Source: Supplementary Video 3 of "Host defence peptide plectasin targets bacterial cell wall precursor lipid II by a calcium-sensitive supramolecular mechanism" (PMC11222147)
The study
The authors use solid-state NMR, high-speed atomic force microscopy (HS-AFM) and activity assays to study how plectasin, a fungal host defence peptide that targets the bacterial cell wall precursor lipid II, acts on membranes, and whether calcium and lipid composition matter.

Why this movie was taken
It is one of a set of HS-AFM movies comparing calcium conditions. There are no cells: the sample is a supported bilayer of the zwitterionic lipid DOPC with 1% lipid II, on mica in buffer. Plectasin (1 µM) is added in the presence of 1 mM Ca2+ and 10 mM EDTA, which chelates divalent ions. There is no fluorescent marker; the single orange panel is an AFM topography image, in which brighter normally means higher (no height scale is shown). Imaging is at 1 frame per second; the printed clock runs from 0 to 222 s, and the paper gives time relative to plectasin addition. Scale bar 100 nm.

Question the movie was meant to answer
Does the surface of the lipid II-containing bilayer change after plectasin is added with calcium and excess EDTA, and if so where, when and how?

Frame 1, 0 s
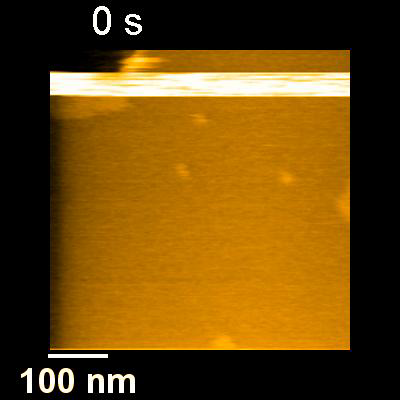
The system is a minimal stand-in for a bacterial membrane: a fluid DOPC bilayer carrying 1% lipid II, the precursor that delivers a disaccharide-pentapeptide unit for cell wall synthesis. Plectasin, a small disulphide-stabilised defensin, is known from other work to grip lipid II around its pyrophosphate and so withhold it from wall-building enzymes. DOPC has no net charge, so lipid II is the main anionic target here. Calcium could assist by bridging acidic groups on the peptide or lipid; tenfold excess EDTA should chelate nearly all of it, so the movie tests what plectasin does with almost no free calcium.

At 0 s the bilayer is mostly flat and continuous, with no lattice or network of bound peptide. Individual lipid II molecules and single peptides probably diffuse too fast to resolve at one frame per second. A few raised spots, roughly 20–30 nm across, could be small peptide–lipid II clusters, adsorbed material or bilayer irregularities. A low raised patch and a deep low area lie near one corner; the latter may be a bilayer gap, but a saturated band crosses there, probably where the tip was disturbed, perhaps by peptide addition, so that region's height is unreliable.

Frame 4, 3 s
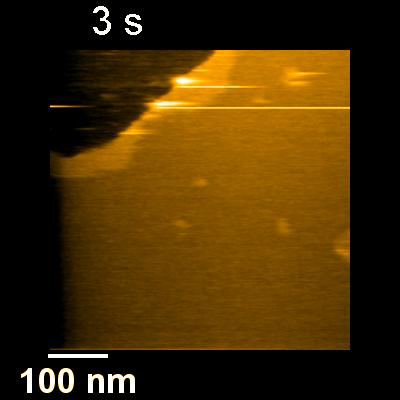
The bilayer holds its organisation over these 3 s: plectasin has not produced any visible network, new pore or thinning across its flat area. The gap seems to widen sharply in the last second, but its border, the raised patch and the spots inside the bilayer all shift the same way by roughly 70–100 nm, so the scan area has probably drifted and exposed more of an existing gap.

The deep low area now looks like a real break in the bilayer rather than tip disturbance, probably exposing mica. A flat, slightly raised band a few tens of nanometres wide lies along parts of the bilayer edge. It could be a local assembly of peptide and lipid II, but because it was already present at 0 s, a pre-existing lipid structure is equally possible. Bright streaks at the edge may be loosely held material dragged by the tip. The persistent spots barely move relative to one another, which suggests aggregates or anchored defects rather than freely diffusing complexes.

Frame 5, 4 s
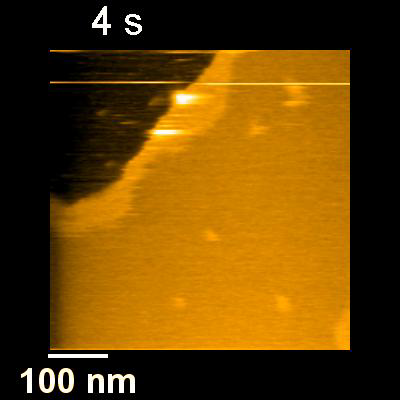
Plectasin still has not visibly reorganised the bilayer: the flat region stays continuous, with no new pore or network. The gap and its raised rim look larger, but every landmark has moved along the slow-scan direction, from about 30 nm for edge material near the scan start to about 130–140 nm for spots near its end. The image is therefore stretched by drift during the scan, so the gap's apparent growth is not evidence of lipid loss. The whole bilayer also reads higher; because this shift is nearly uniform, it is more likely an image-levelling change than a new peptide layer.

The rim remains a flat plateau along the edge, with no independent spreading. Most spots keep their lateral spacing, but the central one has shifted about 15–20 nm sideways relative to its neighbours. If real, that suggests a loosely held aggregate, far slower than a single freely diffusing lipid. Faint patches inside the gap are probably residual lipid or peptide on mica.

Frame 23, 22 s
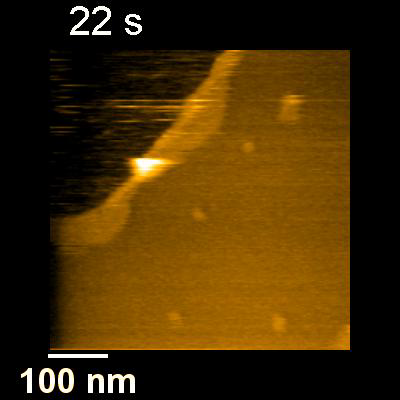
Plectasin still produces no visible network, new pore or thinning in the bilayer. The gap border, rim and most spots move together by about 20–35 nm, so continued drift, rather than lipid loss, explains the edge's displacement.

One aggregate does move by itself. Between 7 and 10 s, the central spot jumps roughly 60–70 nm toward its upper neighbour, then keeps its new position for the next 12 s. This supports the earlier hint that it is loosely held. It probably detached and re-caught, or the tip pushed it; steady diffusion fits poorly.

At the bilayer edge, two tall deposits slide about 50 nm along the border by 7 s, and only one remains by 10 s, at a narrow neck between two rim lobes. They may have merged, or one may have been swept away. The rim keeps its two-lobed plateau and its border looks smoother, with no clear growth into the bilayer. That argues against peptide–lipid II assembly spreading from the edge so far.

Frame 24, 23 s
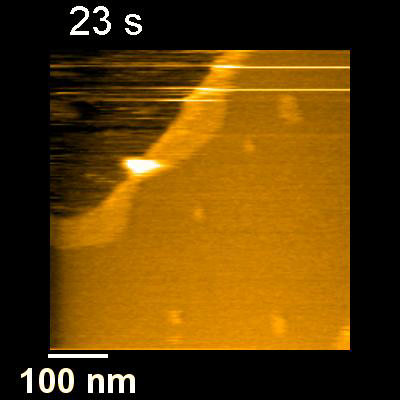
The bilayer keeps its structure over this second: its border, two-lobed rim and main spots stay within about 10 nm of their previous positions, and plectasin has produced no visible network, pore or thinning. Drift has nearly stopped, so this is a cleaner comparison than the earlier ones, and it shows neither lipid loss at the edge nor assembly growing inward from it.

Bilayer and gap both read higher together, so this is most likely another levelling shift rather than peptide covering the membrane or lipid refilling the gap. The raised reading also brings out a darker patch about 40–50 nm across inside the gap. It may be barer mica among loosely adsorbed lipid or peptide, which would fit the streaky texture there, but one frame cannot establish that.

Two single-line streaks run across the rim and bilayer, probably from the tip briefly catching loose material. The tall deposit remains held at the neck between the rim lobes. A faint new mark below one lower spot needs to persist before it counts as a new cluster.

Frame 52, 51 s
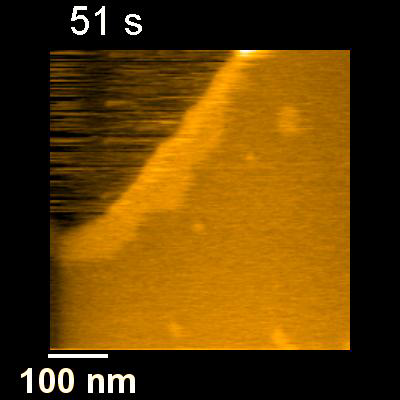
The raised layer grows for the first time: its neck fills in and its area over the bilayer rises by about a quarter, from roughly 21,000–22,000 nm² at 25–29 s to 26,000–27,500 nm² by 34–35 s. The tall deposit held at the neck collapses abruptly between 24 and 25 s and its remnant is gone by 27 s, while the neck is still narrow. From 30 s the neck and the side of the upper lobe next to it push some 25–40 nm into the bilayer, leaving one continuous plateau. The layer then keeps almost the same area to 51 s, while the bilayer spots move together by only about 20–25 nm.

The layer therefore behaves as a mobile sheet, so the earlier view of a plateau without independent spreading no longer holds. Because its area increases, material must have joined it, not just moved from one lobe to the other. The deposit may have supplied lipid or peptide–lipid II, but the sheet starts to spread several seconds after it collapses. Streaks from loose material cross the layer during the advance, so scanning could have helped to push it. The abrupt step followed by a stall does not suggest steady peptide-driven assembly.

Away from the edge, the bilayer remains flat and continuous, with no visible network or new pore. The changing streaks in the gap probably reflect poor tip tracking over loose material, not lipid refilling.

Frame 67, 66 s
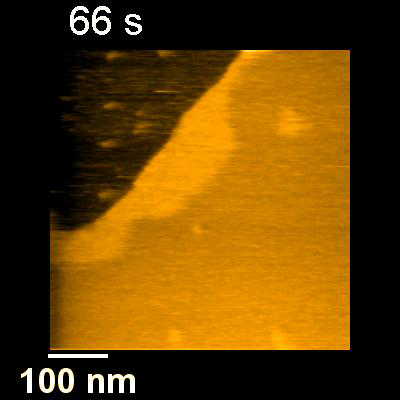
The raised layer mostly holds its area until 61 s, then takes a short step into the bilayer. Up to 61 s it covers 26,000–27,500 nm² with no trend: its outer border bulges outward by some 10–20 nm between the lobes while the lower lobe draws back slightly and a notch reappears, which is mainly redistribution. Between 61 and 62 s the upper lobe moves about 20–25 nm into the bilayer, and the area reaches 28,000–30,000 nm² by 66 s. The gap-side edge and the bilayer spots shift only a few nanometres.

A gain of 5–10% is weak evidence for net growth. Plectasin–lipid II complexes from the fluid bilayer may be joining the border, but loose lipid spreading or tip displacement could look the same. A small bilayer spot near the border disappears between 62 and 63 s; it may have merged with the layer or been swept away.

In the same second as the step, the gap loses its streaks, revealing discrete deposits, some faintly visible earlier in the same places. Better tip tracking probably unmasked them, so they need not be new binding; it may also exaggerate the change at the layer's border. The remaining bilayer shows no network or pore.

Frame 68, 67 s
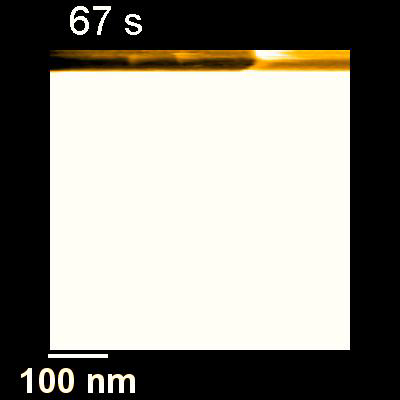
The bilayer cannot be followed through most of this second, and the blank area is not a membrane response. In the first roughly 35 nm of the scan, the gap, its edge and the adjoining bilayer are still recognisable, with edge and deposits displaced together by about 20–30 nm. The signal then saturates across the full width from one scan line to the next, over the bilayer and the region where the gap had been alike. Peptide binding or lipid spreading could not raise everything so uniformly within milliseconds; the tip has most likely lost its tracking.

The blank does not date the addition of plectasin. Companion recordings from the same study lose tracking in the same way: one with calcium does so repeatedly although its clock already reads more than 300 s, and one without calcium does so at 74 s with no change in its raised layer afterwards. In related work the peptide is pipetted into the recording chamber (PMC13139365), so liquid handling is a possible cause here, but so are refocusing or a tip fault. The useful comparison is with the bilayer once tracking recovers.

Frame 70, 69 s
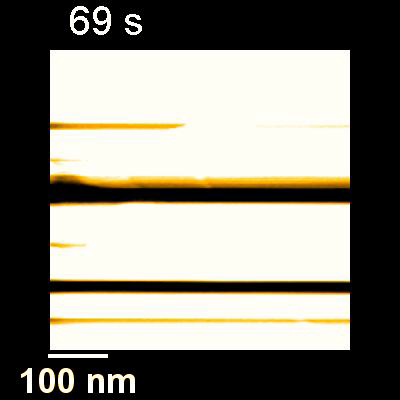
Whatever plectasin may be doing to the bilayer cannot be read over these 2 s, because the tip has still not regained steady contact. At 68 s it briefly recovers the border between gap and bilayer near the scan start, within about 10–20 nm of its sideways position at 67 s, so the gap had not closed when the signal was lost. By 69 s, extreme high and low readings alternate in full-width bands crossing gap and bilayer alike. Lipid cannot flood and empty hundreds of nanometres within tens of milliseconds, so the low bands are not pores or membrane thinning, nor the high ones a peptide coat.

A lower strip that ends partway across the scan at 69 s may be another glimpse of the gap beside higher bilayer, but that is a guess. The disturbance could come from liquid being added or exchanged, or from instrument instability alone, and nothing in these frames tells the two apart.

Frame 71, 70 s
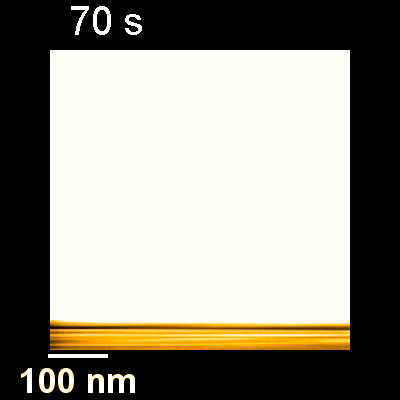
The bilayer is still unreadable for most of this second, but the surface probably begins to come back within tracking range near its end. Over roughly the last 40 nm of the scan, saturation gives way to mid-range heights, without the extreme swings seen at 69 s. The strip still consists of stripes running the full width along the scan lines, which point to tip or feedback instability rather than ordered plectasin–lipid II rows; bound peptide has no reason to align with the scan direction.

The strip shows no recognisable rim, cluster or membrane border. Slightly lower readings at one side could be the gap or a scan-edge effect, so they do not show whether the gap has changed.

The return of intermediate heights suggests that the disturbance is settling, as expected after liquid exchange, but does not prove that peptide was added. Any response of the bilayer to plectasin must be judged once whole frames return.

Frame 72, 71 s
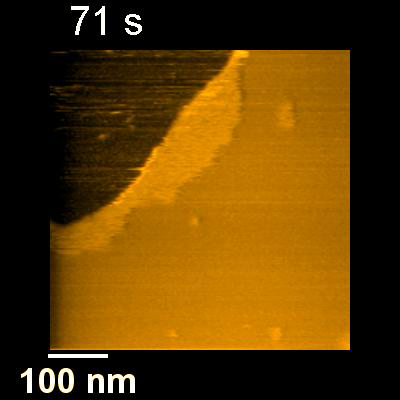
The bilayer has come through the disturbance intact. Tracking returns over the whole frame, showing a flat, continuous membrane with no lattice, peptide network or new pore away from the existing gap. The saturation at 67–70 s was therefore instrumental, as suspected, and caused no lasting membrane damage here.

The gap is still open with a sharp, gently curved border, and the raised layer still follows it as one plateau, roughly 75–85 nm across at its broad upper lobe and narrower below, with the notch between. Its height above the bilayer looks uniform, so it still behaves as a coherent layer rather than scattered aggregates.

The layer has not grown across the blank. It appears smaller, about 25,000 nm² against 29,000–30,000 nm² at 66 s, and along its middle the outer border sits some 10–20 nm closer to the gap than the drift of the bilayer spots explains. The elongated spot, now about 20 by 40 nm, and its smaller neighbour have shrunk by about 40% as well, and everything looks crisper, so a sharper or gentler tip probably accounts for much of this; some real retraction is possible. This frame, not 66 s, is therefore the fair baseline for later growth.

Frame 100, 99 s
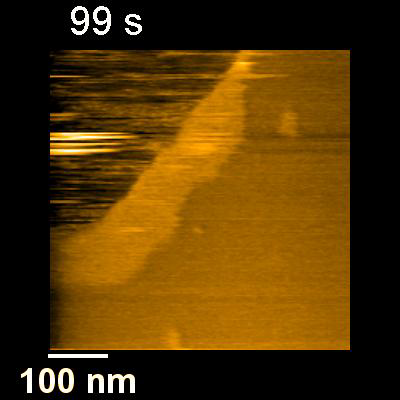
The raised layer advances again over the bilayer, and most of the gain comes through its lower lobe. Its area rises from about 25,000 nm² at 71 s to 30,000–31,000 nm² by 85 s, as the outer border moves out by 10–20 nm; the bilayer spots look larger again too, so a blunter tip may explain part of this early gain. Between 87 and 89 s the growth is unmistakable: the notch fills and the lower lobe's outer border jumps about 40 nm, reaching some 50–60 nm beyond its 87 s position by 95–99 s, while the spots nearby move only a few nanometres. By 99 s the layer covers about 41,000 nm².

The upper lobe gains little width after 85 s and the gap border shows little independent movement, so material has been added on the bilayer side rather than drawn visibly from the upper lobe; supply from outside the field remains possible. Recruitment of plectasin–lipid II from the bilayer would fit, but the layer also jumped and stalled earlier, so lipid spreading or tip-driven displacement could explain this too.

A small lower spot enlarges by 76 s and persists, possibly a growing aggregate. Elsewhere the bilayer shows no network or new pore. Stronger streaks in the gap probably reflect loose material or poor tracking; it has not resealed.

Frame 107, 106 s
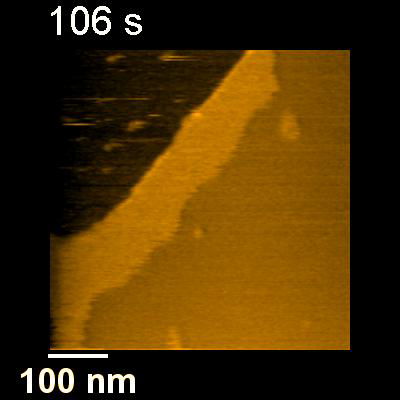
The raised layer grows in two rapid steps at opposite ends, while the bilayer spots move together by only about 5 nm. Between 100 and 101 s, a new arm roughly 40–50 nm wide appears past the lower lobe, running over 100 nm to the edge of the field, and then mostly holds its shape. It may have spread in from outside. By 105 s the narrow upper neck, with a tall deposit present until 102 s but gone by 104 s, has become a broad band, whose shoulder advances again by 106 s.

Deposit loss followed by neck filling repeats the earlier sequence, so the deposit may feed the layer, or the tip may displace both. The coherent, stepwise spread fits a mobile lipid or lipid–peptide sheet; plectasin–lipid II recruitment remains possible but unproven.

The gap border hardly moves. Clearer tracking inside the gap again reveals discrete deposits and may sharpen the upper rim, but the lower arm appeared before it improved. The remaining bilayer shows no network or pore.

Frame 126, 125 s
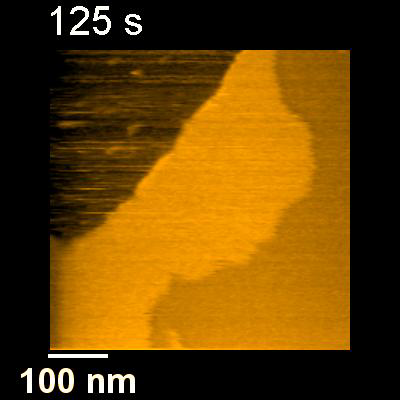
The raised layer now spreads rapidly across the bilayer, more than doubling its visible area in 19 s, from about 47,000 to 110,000 nm². Its upper shoulder advances about 90 nm by 109 s, most of it in the single second to 107 s, covering the elongated aggregate. The middle fills by 116 s, and a broad lobe pushes forward by 119 s and pauses to 122 s. Then comes the fastest burst: the lower arm widens by about 100 nm and the layer gains roughly 30,000 nm² between 122 and 125 s. The gap border and remaining spots shift by only about 10 nm or less, so this is net growth, not drift or transfer from one lobe to another.

The earlier idea that deposits feed the layer cannot explain this much: the visible ones are far too small. Supply probably comes through the fluid bilayer or from outside the field. Such fast, cooperative spreading fits plectasin–lipid II recruitment: in a companion recording with calcium and DOPC/DOPG, a patch that is uniform at first is likewise swept from its edges by a smooth raised layer minutes into the recording. Lipid spreading is still not excluded here. A lobe front briefly parallel to the scan lines hints at tip influence.

The small central spot vanishes by 112 s, before the layer reaches it. The uncovered bilayer shows no pores, and the layer no resolved lattice.

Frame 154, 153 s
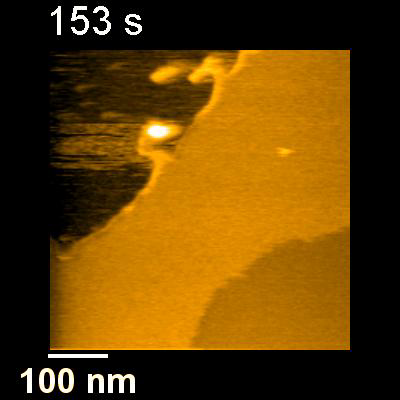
After a stall the raised layer spreads again and now covers most of the visible bilayer, leaving flat membrane only in the corner farthest from the gap. From 126 to 134 s its area barely rises, about 110,000 to 115,000 nm², although its lower notch has filled; the upper front then reaches the side of the field by 139 s and sweeps down that side, taking the layer to about 150,000 nm² by 152–153 s. The main gap border shifts only about 20–30 nm or less, so most growth is over bilayer.

This extent creates a supply problem: 1% lipid II within the field could probably anchor a compact plectasin layer over only a small fraction of it. The layer may be loosely packed, draw lipid II from outside, or contain much ordinary lipid. From other work, plectasin gathers lipid II into large carpet-like assemblies at both low and high calcium (PMC13139365), so a carpet of this extent is not unexpected.

The gap side now changes too. A tall deposit appears at 131 s and persists; ridges higher than the layer form along the border, extending hooked protrusions by 146–148 s. The membrane edge may be curling or extruding lipid–peptide material, though deposition or tip dragging could contribute. No lattice or pore is resolved.

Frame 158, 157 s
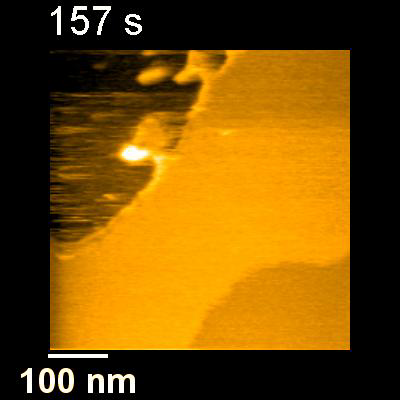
The raised layer keeps spreading over the last uncovered bilayer, now mainly along the far side of the field. There its front advances about 50 nm by 156 s and then pauses, while the end nearest the scan's finish barely moves. The front is ragged and stepped at 154 s but smooth by 156 s, as expected if line tension rounds the border of a fluid layer, whether lipid or lipid–peptide. The overall rise in height at 157 s affects covered and bare bilayer alike, so it is not another layer of peptide.

At the gap, the tall deposit jumps about 40 nm toward the base of its protrusion between 154 and 155 s. This exposes a lower patch, probably residual lipid or peptide on mica. Its abrupt cut-off along one scan line at 154 s favours tip displacement. A small spot on the layer also moves roughly 60 nm between 155 and 156 s, then again, well beyond drift, so it is loosely held and probably dragged too. No pore or lattice is resolved.

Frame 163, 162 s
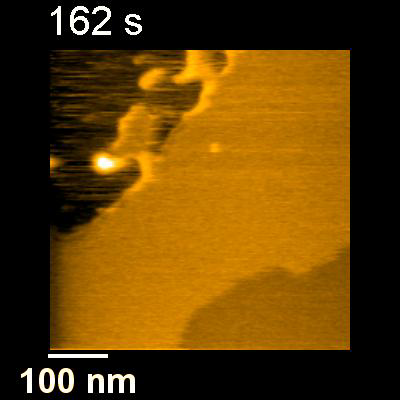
The raised layer nearly stops spreading, while material at the gap edge keeps reorganising. Its far front moves sideways by about 20 nm between 157 and 158 s, but the nearby gap border moves with it, so this is mostly drift. Afterwards the front only forms a small lobe beside a shallow recess. The pause may mean that lipid II, peptide or loose lipid is running short, or it may be another temporary stall.

The tall deposit moves roughly 25 nm farther into the gap than the border does, stretching the arm that tethers it. The adjoining patch also widens into a coherent flat lobe, so it is probably a lipid or lipid–peptide sheet spreading over mica rather than the fixed residue suggested earlier, though tip pulling could contribute.

The small spot on the layer moves along the slow-scan direction until 160 s, then jumps back by about 40 nm by 162 s. Steady drift cannot explain that; slow diffusion or tip displacement can. The remaining membrane shows no pore or lattice.

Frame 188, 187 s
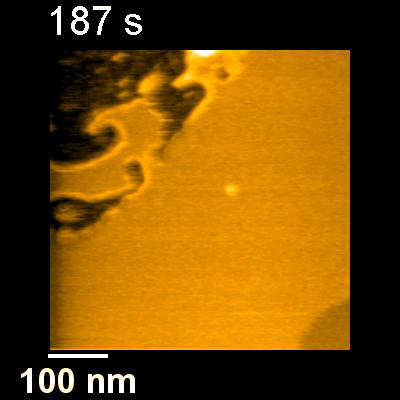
The raised layer resumes spreading and leaves only a small corner of original bilayer uncovered, so the earlier pause was a temporary stall rather than exhaustion of its supply. Its recess straightens by 170 s, one end jumps about 100 nm by 174 s, and the opposite end advances about 50 nm between 183 and 187 s. Because the gap border barely moves, drift cannot explain most of this. Fluid plectasin–lipid II–lipid material could spread this way, but so could lipid alone.

Inside the gap, the flat lobe extends a tongue behind the tall deposit, which stretches, dims and is gone from view by 179 s. The deposit may be a lipid reservoir unfolding into the tongue, or it may have been pulled away. The tongue then broadens to the field edge, leaving enclosed pockets, while a second hook grows from the lobe between 174 and 187 s. Its coherent, raised rims support a spreading sheet, although tip pulling remains possible. The gap is partly refilling; no new pore or lattice is resolved.

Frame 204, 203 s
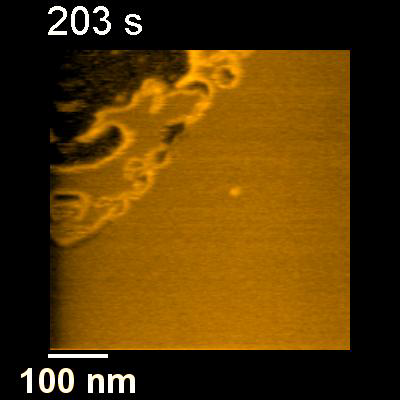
The raised layer completes its spread over the visible bilayer: the last uncovered corner, about 80 nm wide, shrinks to a sliver by 195 s and is gone by 198 s. The spot on the layer shifts by under 10 nm, so drift cannot explain this. It still cannot be told whether the layer is plectasin–lipid II-rich or mostly lipid.

The sheet inside the gap now joins the original membrane border. An arm bridges the upper channel by 195 s, isolating pockets that narrow or partly fill. In the lower channel a tall deposit appears by 190 s, dims to 195 s and is replaced by flat sheet by 198 s, leaving a hole that closes to a slit by 203 s. This sequence supports deposits acting as lipid reservoirs, perhaps adsorbed vesicles that collapse and spread.

Raised seams persist where sheets meet, suggesting incomplete fusion, curled edges or trapped lipid–peptide material. The residual holes are unfilled remnants rather than plectasin pores; no lattice is resolved.

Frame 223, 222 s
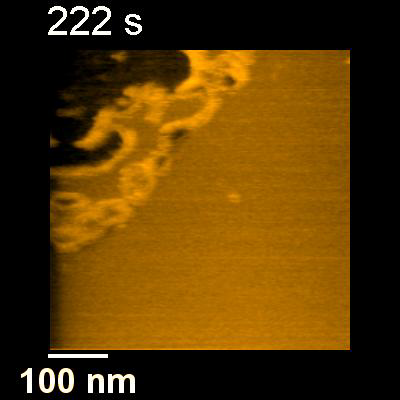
The raised layer now covers all the visible membrane away from the gap, so change is confined to the gap edge. There the sheet's outline and hooks keep their places, shifting only by the roughly 10 nm of shared drift, while its ridges gradually widen. Small rings at the lower seam become one larger ring by 206 s, and the pockets mostly narrow or become shallower. Lipid or plectasin–lipid II material may be collecting at these edges. However, a progressively blunter tip would also widen ridges and shrink holes; the spot on the layer fades after 212 s without clearly widening, so it does not settle this.

The sheet inside the gap reads nearly as high as the covered membrane. This weakens the idea of a second layer stacked on bilayer: both may be one altered membrane state. A companion recording without calcium, in DOPC/DOPG, also fills its gaps with flat sheet laced with ridged loops, so this edge behaviour is not peculiar to one bilayer. Plectasin–lipid II enrichment remains likely rather than shown, because nothing here reports composition and no peptide-free bilayer is available for comparison. No lattice or new pore is resolved; the main gap stays open.

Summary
A fluid DOPC bilayer with 1% lipid II gives plectasin its cell wall target without cells. From other work, plectasin binds lipid II's pyrophosphate and gathers it into large carpet-like assemblies at both low and high calcium (PMC13139365). Here, excess EDTA should leave almost no free calcium. At 0–23 s the membrane is flat and continuous beside an existing gap, with a raised layer already along part of its edge. This layer gains about a quarter in area at 30–35 s, holds until 61 s and takes a small step by 66 s. Tracking fails at 67–70 s, but the membrane returns intact at 71 s, with the layer no larger than before.

The layer then spreads in stalls and jumps, from about 25,000 nm² at 71 s to 47,000 at 106 s and 110,000 at 125 s, fastest at 122–125 s. After a stall to 134 s it covers most of the visible bilayer by 153 s and all of it by 198 s. It has a sharp front and uniform height, as expected of a coherent domain, probably plectasin–lipid II-rich or an otherwise altered lipid layer. From 131 s, deposits and ridges appear at the gap edge. Flat sheet then partly refills the gap, leaving ridged seams and small holes at 222 s. No lattice or new pore is resolved.

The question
Partly answered. The surface clearly changes: a raised layer spreads from the gap edge across the bilayer (35, 71, 125, 153 and 198 s), and the gap partly refills. Low free calcium therefore does not prevent reorganisation. The movie alone does not show that plectasin causes it: the layer exists at 0 s, composition is unlabelled, and there is no peptide-free recording. Companion movies make a plectasin–lipid II carpet the likelier reading. In DOPC/DOPG with calcium, a patch with no visible layer at 0 s is swept from its edges by a similar layer by 360 s. In DOPC without calcium, a narrow edge band is likewise present at 0 s and spreads, but slowly, over some 1,000 s, and becomes mottled. If the clock starts at addition, as the paper's timing convention suggests, all growth here follows exposure. The 67–70 s blank is weak evidence for later addition, because similar losses of tracking recur in companion movies. Calcium's effect cannot be judged: the faster spread here than in the calcium-free DOPC movie compares single recordings with different gaps and scanning histories.

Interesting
1. The layer starts at a membrane edge and advances by stalls and jumps. Edges may nucleate or supply the altered state; the edge-first start recurs in the companion DOPC/DOPG movie with calcium, so it is not peculiar to this gap. In the companion DOPC movie with calcium, by contrast, raised patches are scattered within the field. The cause is uncertain, since the tip may contribute. Varying scan force, pausing scanning and imaging gap-free bilayers would test this.

2. The layer covers everything, although 1% lipid II could probably anchor compact plectasin over only a few percent of the area. It stands above the bilayer by about a third to two-fifths of the gap's depth; if the gap is one 4–5 nm bilayer deep and the height scale is linear, that is roughly 1.5–2 nm, about one small folded peptide. It may contain much ordinary lipid, be loosely packed, or include peptide not bound to lipid II. I am confident about the visible coverage, but not the composition. Vary lipid II from 0 to 4%, and combine AFM with labelled peptide and lipid II.

3. The gap refills after the layer has spread widely, with tall deposits giving way to flat sheet. Adsorbed vesicles may collapse, or peptide insertion may expand the membrane and push lipid outward, leaving ridged seams. Membrane also spreads into gaps in both companion DOPC/DOPG movies, with ridged loops in the calcium-free one and mostly smooth sheet in the calcium one, so spreading probably accompanies the layer rather than being chance debris. Tip dragging remains possible. Rinsing away vesicles, labelling lipid and measuring ridge heights would separate these.

